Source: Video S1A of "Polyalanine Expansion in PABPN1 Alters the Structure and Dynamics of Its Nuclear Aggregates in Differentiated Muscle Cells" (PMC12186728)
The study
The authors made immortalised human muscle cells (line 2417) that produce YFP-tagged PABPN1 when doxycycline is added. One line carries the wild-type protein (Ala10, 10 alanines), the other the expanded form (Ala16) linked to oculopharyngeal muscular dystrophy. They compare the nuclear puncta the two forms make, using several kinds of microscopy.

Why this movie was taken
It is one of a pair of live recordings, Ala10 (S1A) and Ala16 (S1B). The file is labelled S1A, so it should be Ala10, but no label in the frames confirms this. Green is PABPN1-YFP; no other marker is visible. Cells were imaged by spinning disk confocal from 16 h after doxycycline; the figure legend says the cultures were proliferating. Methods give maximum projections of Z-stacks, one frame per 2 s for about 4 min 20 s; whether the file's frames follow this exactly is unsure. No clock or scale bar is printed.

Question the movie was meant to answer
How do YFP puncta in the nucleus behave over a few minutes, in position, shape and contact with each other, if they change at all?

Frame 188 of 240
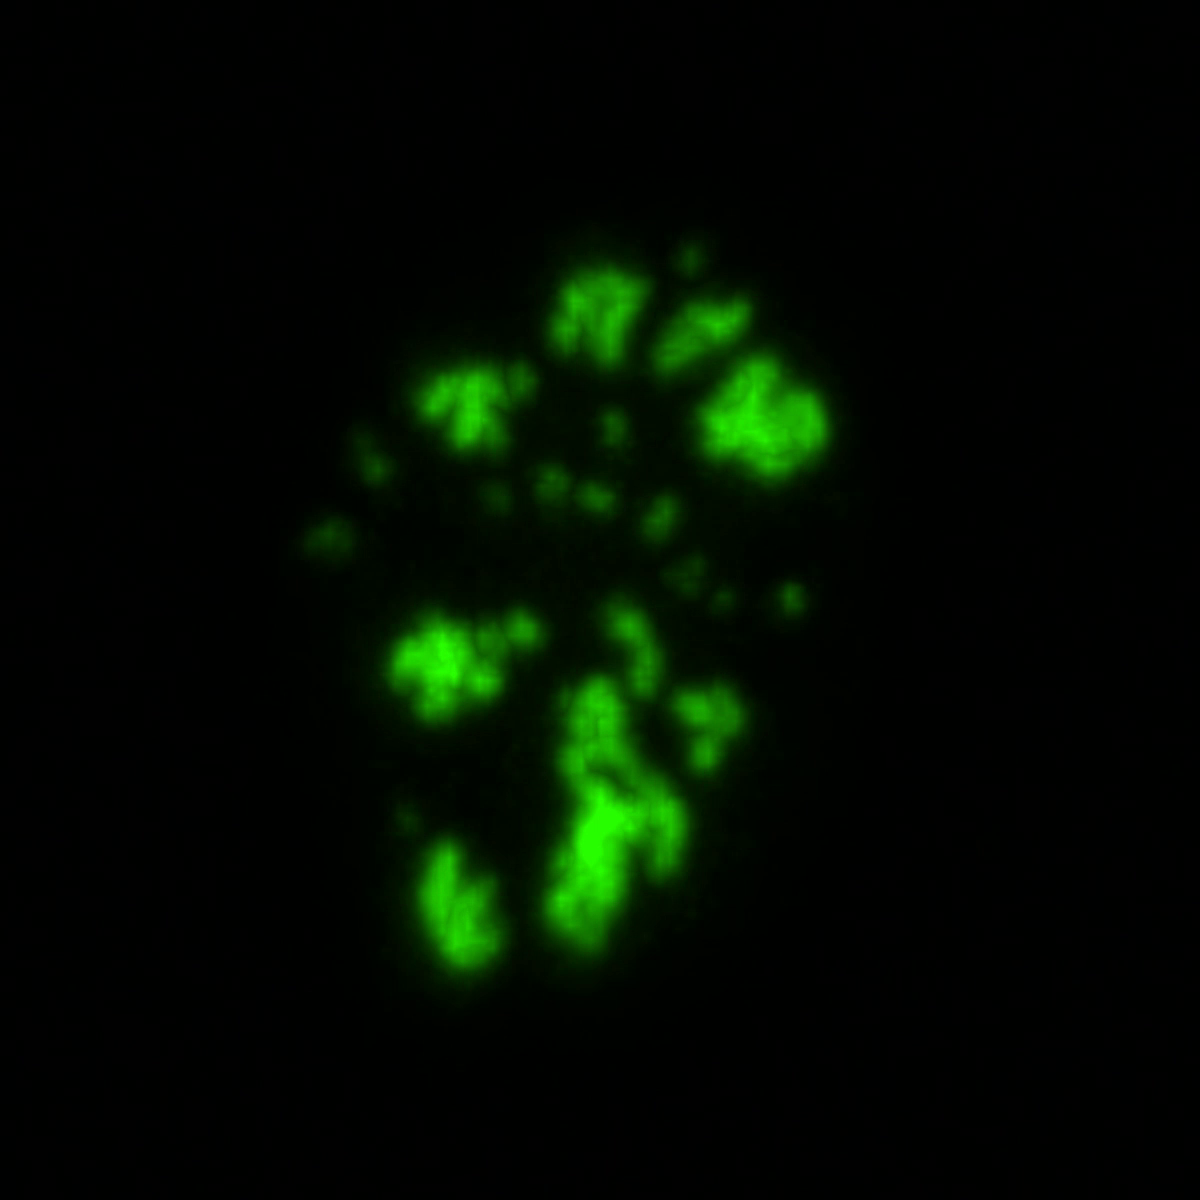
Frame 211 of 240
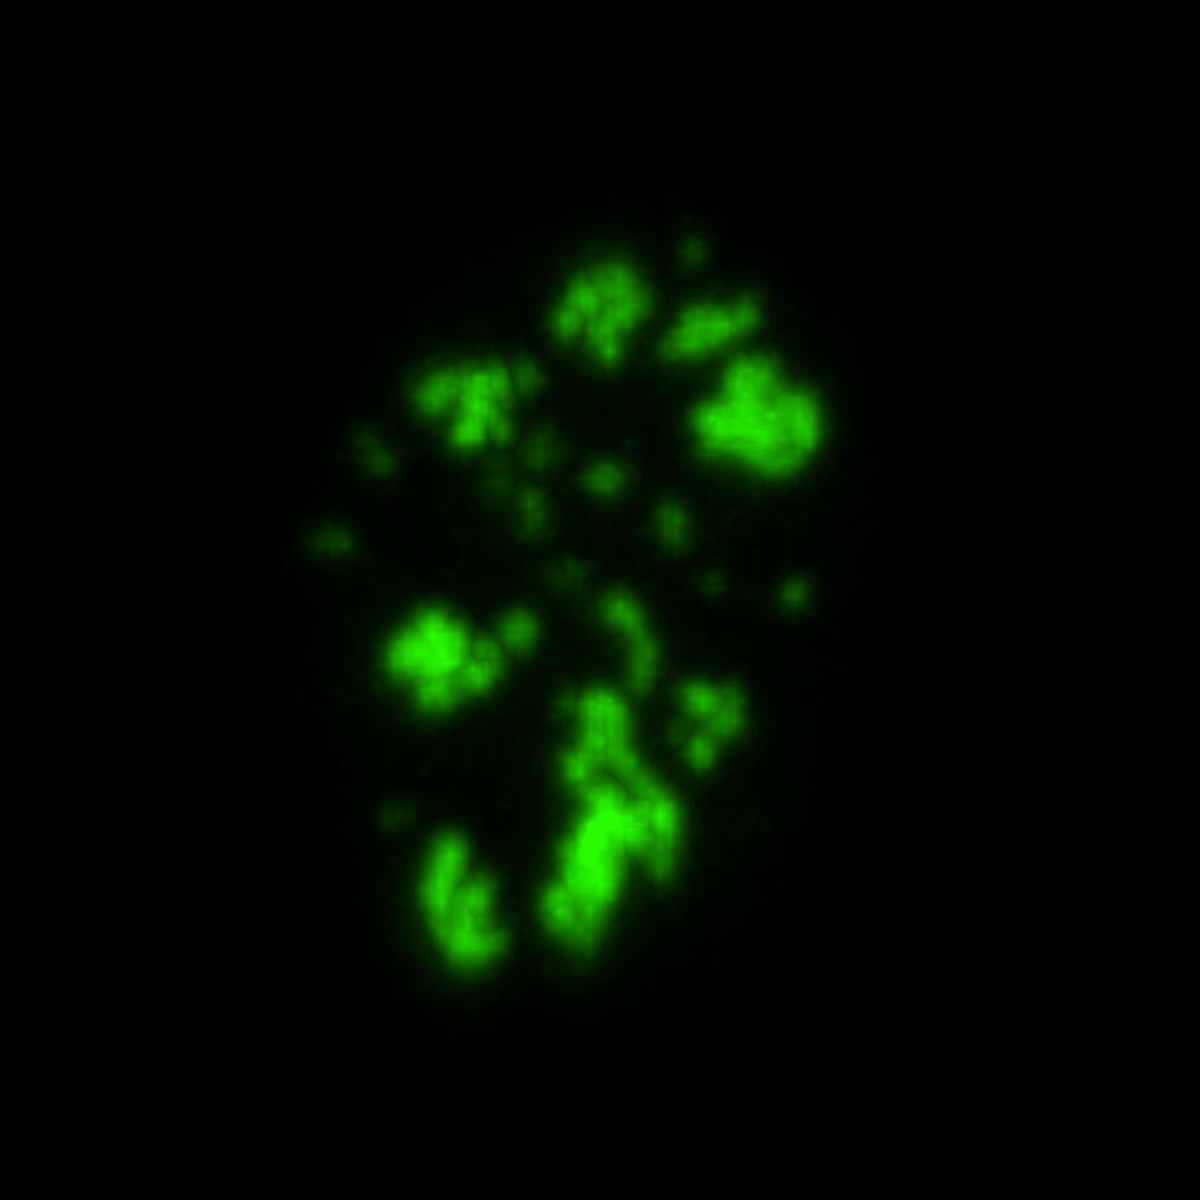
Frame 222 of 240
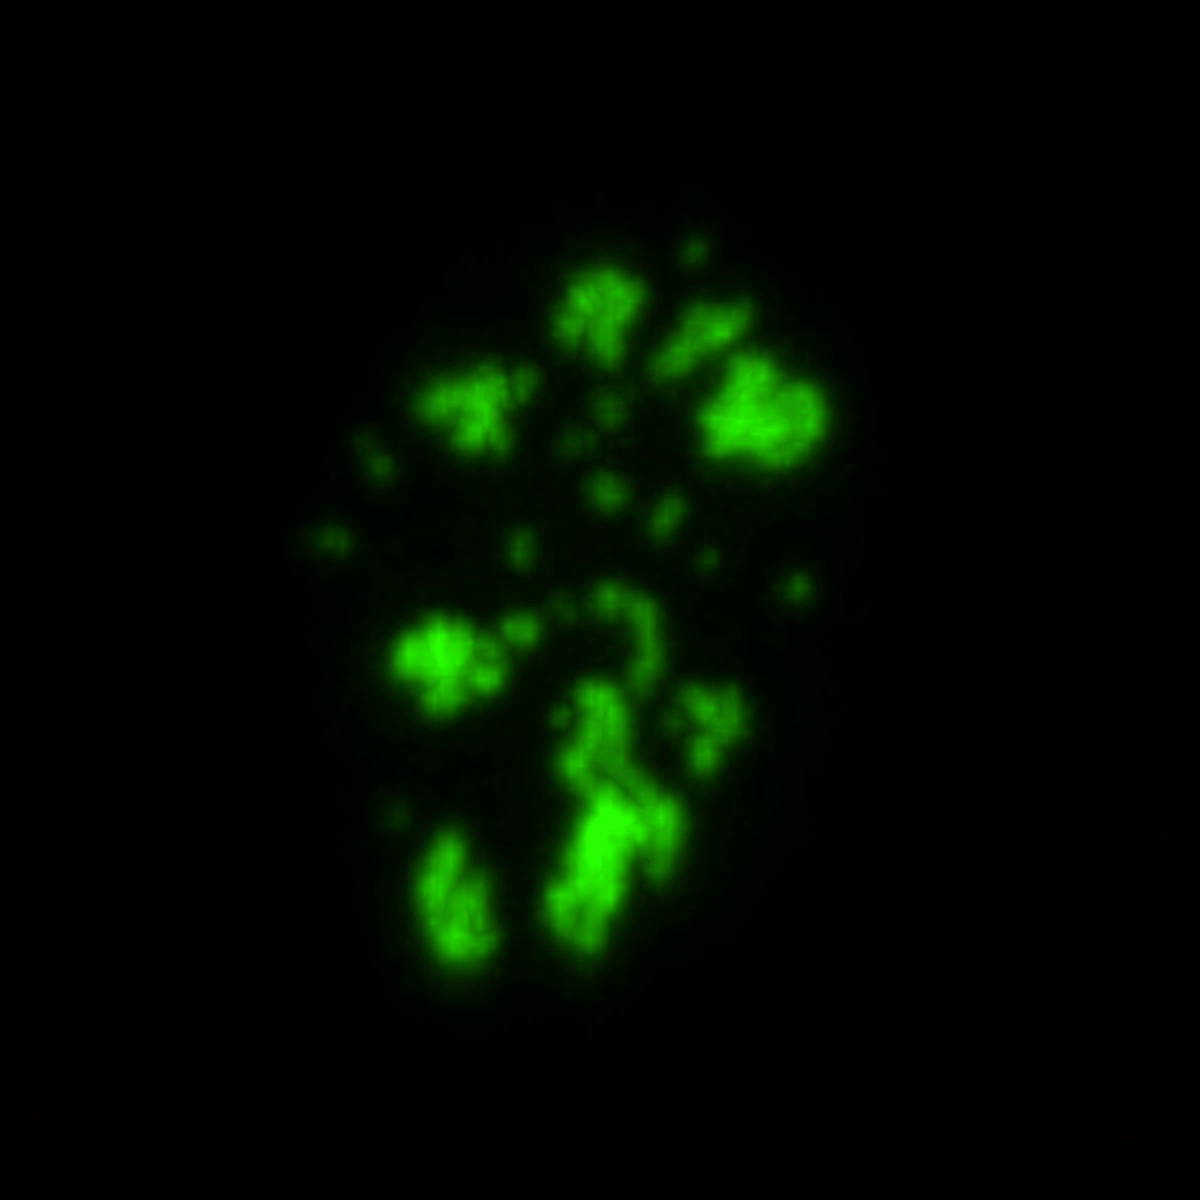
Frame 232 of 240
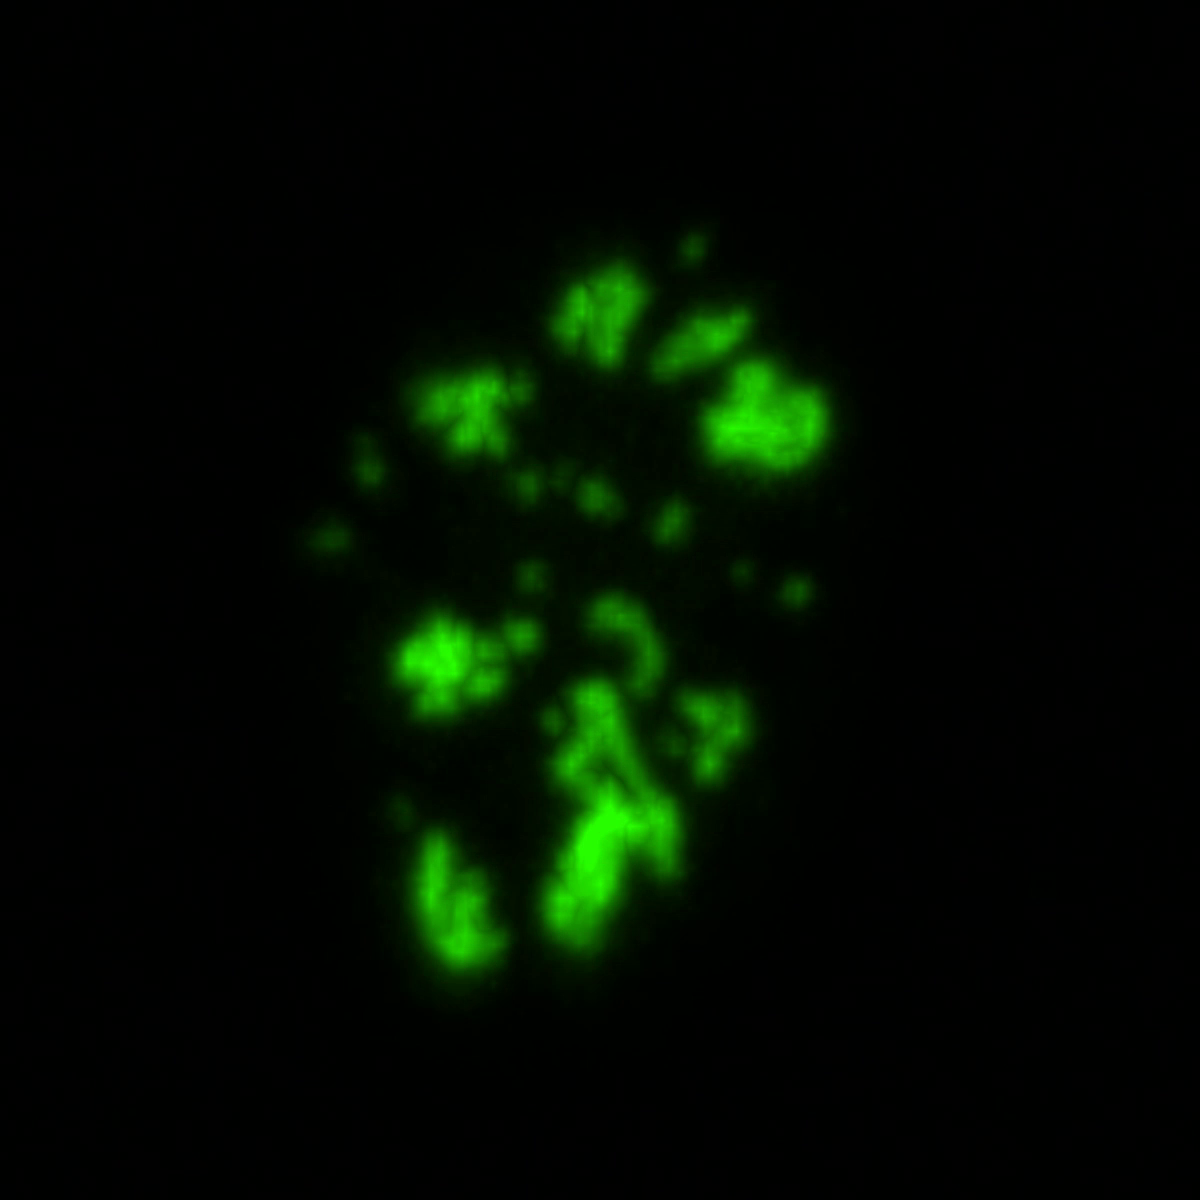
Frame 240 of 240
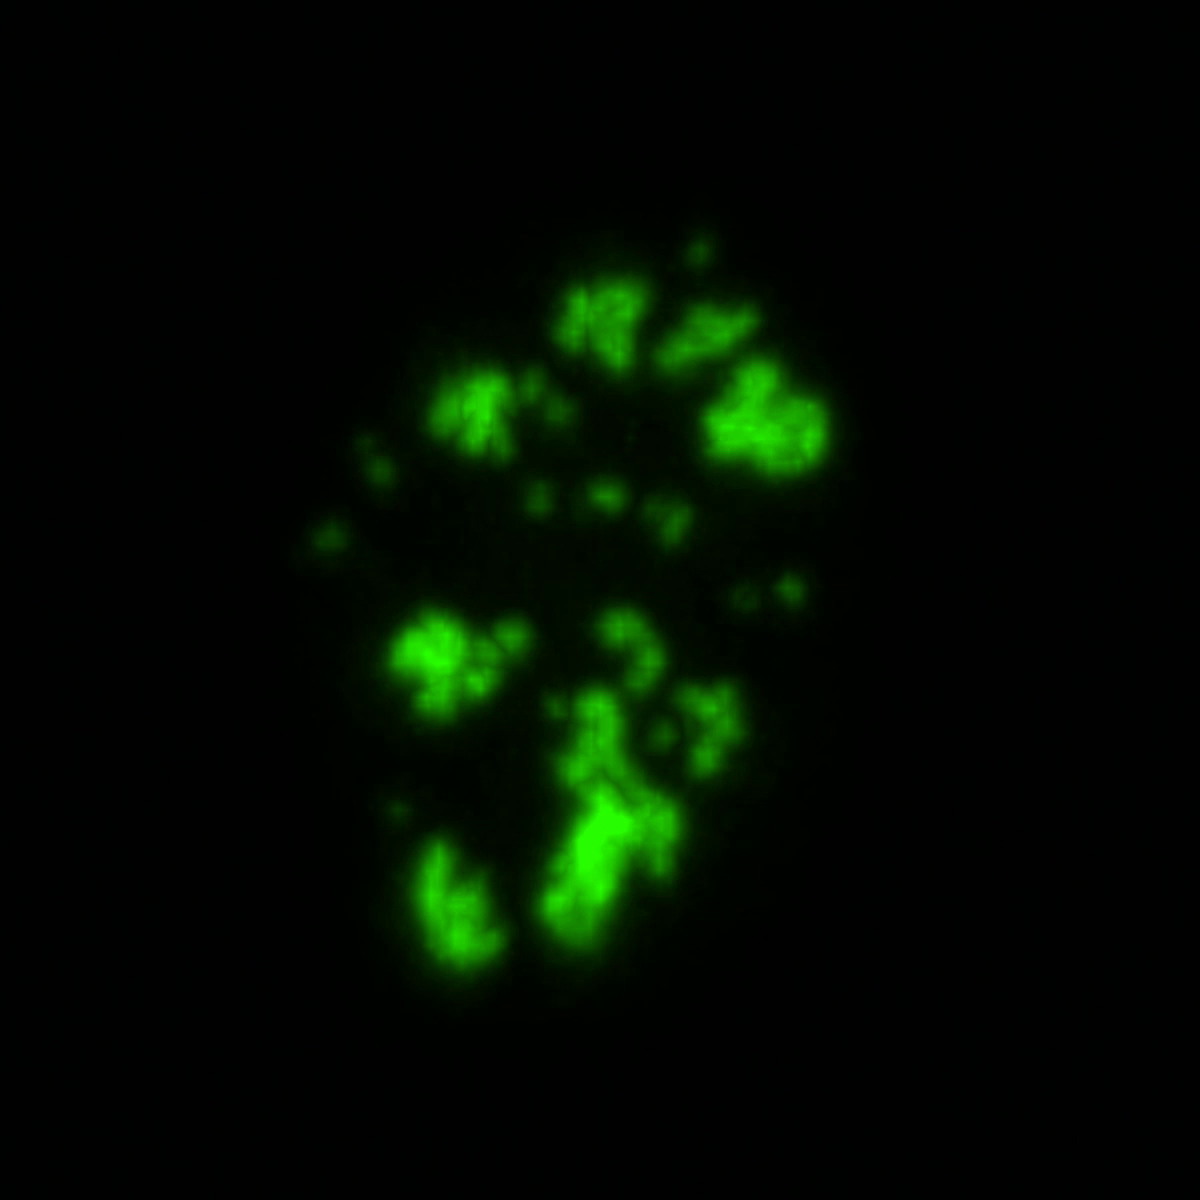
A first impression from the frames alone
The branched cluster changes, without reverting in the recording, from a broad ladder-like block to a narrow A-shaped frame. Seen: in frames 1-169 the upper part is broad, often with two parallel strands around a small pore. From about frame 199 it is a much narrower stalk. One leg ends in a foot beside the trunk and a long strand runs to the side arm, with a slit between them. The narrow form is still there at frame 240, so this change is not clearly reversible, unlike most of the flexing in the notes. Inference: two laterally joined strands may have slid or unzipped while their end junctions held. That would be an internal network rearrangement opposite in direction to droplet rounding. A turn in depth is the main alternative.

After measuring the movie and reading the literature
Branched protein cluster narrows and stays narrow
In one living muscle-cell nucleus, the top of one branched cluster of the RNA-binding protein PABPN1 shrank to about three-quarters of its apparent width in roughly 25 seconds and stayed narrow for the 40-45 seconds left in the film, but the flattened recording cannot tell whether it reorganised or turned.

The test that would settle what happened, the depth of each strand in the Z-stacks, cannot be run, because only flattened projections are available. Whether the change lasts cannot be tested beyond the 40-45 seconds left in the film. This is one event, in one cluster of one nucleus, in one of two movies.

What is seen is solid. PABPN1, an RNA-tail-binding protein over-produced with a YFP tag, forms clusters in this nucleus, which Fig 4G supports as wild-type Ala10. With repeated frames removed (115 distinct images) and the nucleus aligned, the top of the branched cluster is 30-35 pixels wide on average until about frame 182, then falls within about 25 s to 24-26. No image from frame 199 on overlaps any before frame 176, and aligning the cluster itself leaves 32.4 against 25.7. Only the left edge moves. The region is not saturated, and other clusters do not shrink alike.

Three parts of the first reading need narrowing. The change begins near frame 184; the slit is not new, being at least as deep in the first fifty frames; and the pore between strands fades rather than opens, which speaks against unzipping at the top.

The cause is untested. I lean to a strand folding over or under its neighbour (about 55%): twice as much projected signal is lost as gained, and the hook above changes at the same time. But that evidence is weak. An earlier quiet interval lost nearly as much net signal, some signal is gained at the foot, and the right strand brightens slightly, so strands merging in the plane remains possible (about 25%). A dim spot left of the stalk carries at most 8-15% of the loss, so pinching off cannot be the main account.

The event is not unique. By shape change its best window is fifth of 55; by width step it is first of 181, but S1B reaches the same size. A scan for lasting, non-overlapping steps found two further clusters in S1A and one in S1B. After local alignment the S1B step holds, the top-left one nearly holds, and the bottom-left one does not; the first two broaden. Lasting reshaping, either way, is therefore part of how these clusters behave in both movies.

The paper scores only three-frame overlap. The nearest opened work reports wild-type puncta fusing into irregular, fast-exchanging accumulations. What is left as new is one measured time course, of modest interest.

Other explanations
(1) In-plane rearrangement: left strand slides down or merges into the right one while junctions hold, about 25%. FOR: junctions persist, gain at the foot, right strand slightly brighter. AGAINST: deficit twice the gain; the slit is old; the pore fades rather than opens, so 'unzipping' at the top is not supported. (2) A lobe pinching off to the left, about 15%. FOR: a separate peak is seen left of the stalk (values 78, 62, 107 across spot, gap and stalk at f226-240). AGAINST: a disc on it holds only 8-15% of the lost signal, including glow from the stalk, and a spot was close by at f12 and f75. It can explain a small part at most. (3) Drift, bleaching, saturation, repeats or display, under 5%: total falls about 3% from f100-170 to f199-240, area over 90 here falls 17%, the trunk's 1% and other clusters' 0-5%; unsaturated region. A local axial shift is not excluded and belongs with the leading explanation. (4) Selection from continual flexing: supported. Shape change ranks 5th of 55 windows, and other S1A clusters reach 7-8%; width step ranks 1st of 181 in S1A (-7.9) but S1B reaches +8.0; lasting steps occur in other clusters.

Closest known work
Nearest opened: PMC10403730: over-expressed PABPN1-10A puncta fuse into larger irregular accumulations over 24-48 h (fixed time points) and recover fast after bleaching. Same: wild-type PABPN1, irregular, mobile material. Different: other cells, no minute-scale shape record of one cluster in the passages read. PMC12186728 (source, opened): same nucleus, only pooled overlap. PMC9221825 (opened): nuclear speckles are typically irregular and round up when transcription is blocked, returning in tens of minutes; different marker and timescale. PMC2712759: listed by search, not opened. Left as new: only a time course of one cluster's reshaping. Flexing of nuclear speckles within minutes is established knowledge that I did not test against an opened paper. Ten searches at most were allowed; eight run gave no description of this event.

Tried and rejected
Whole-nucleus drift, bleaching and repeated frames; local cluster drift; saturation. Slit opening as a new event: rejected. Fixed threshold 50 gave a re-broadening at f221-230 (46.7) because dim neighbouring spots joined the mask; half-maximum width does not show it. Uniqueness: rejected. Pinched-off spot as the main destination: rejected at 8-15% of the loss. Not possible: 3D shape, and permanence beyond the end of the film.

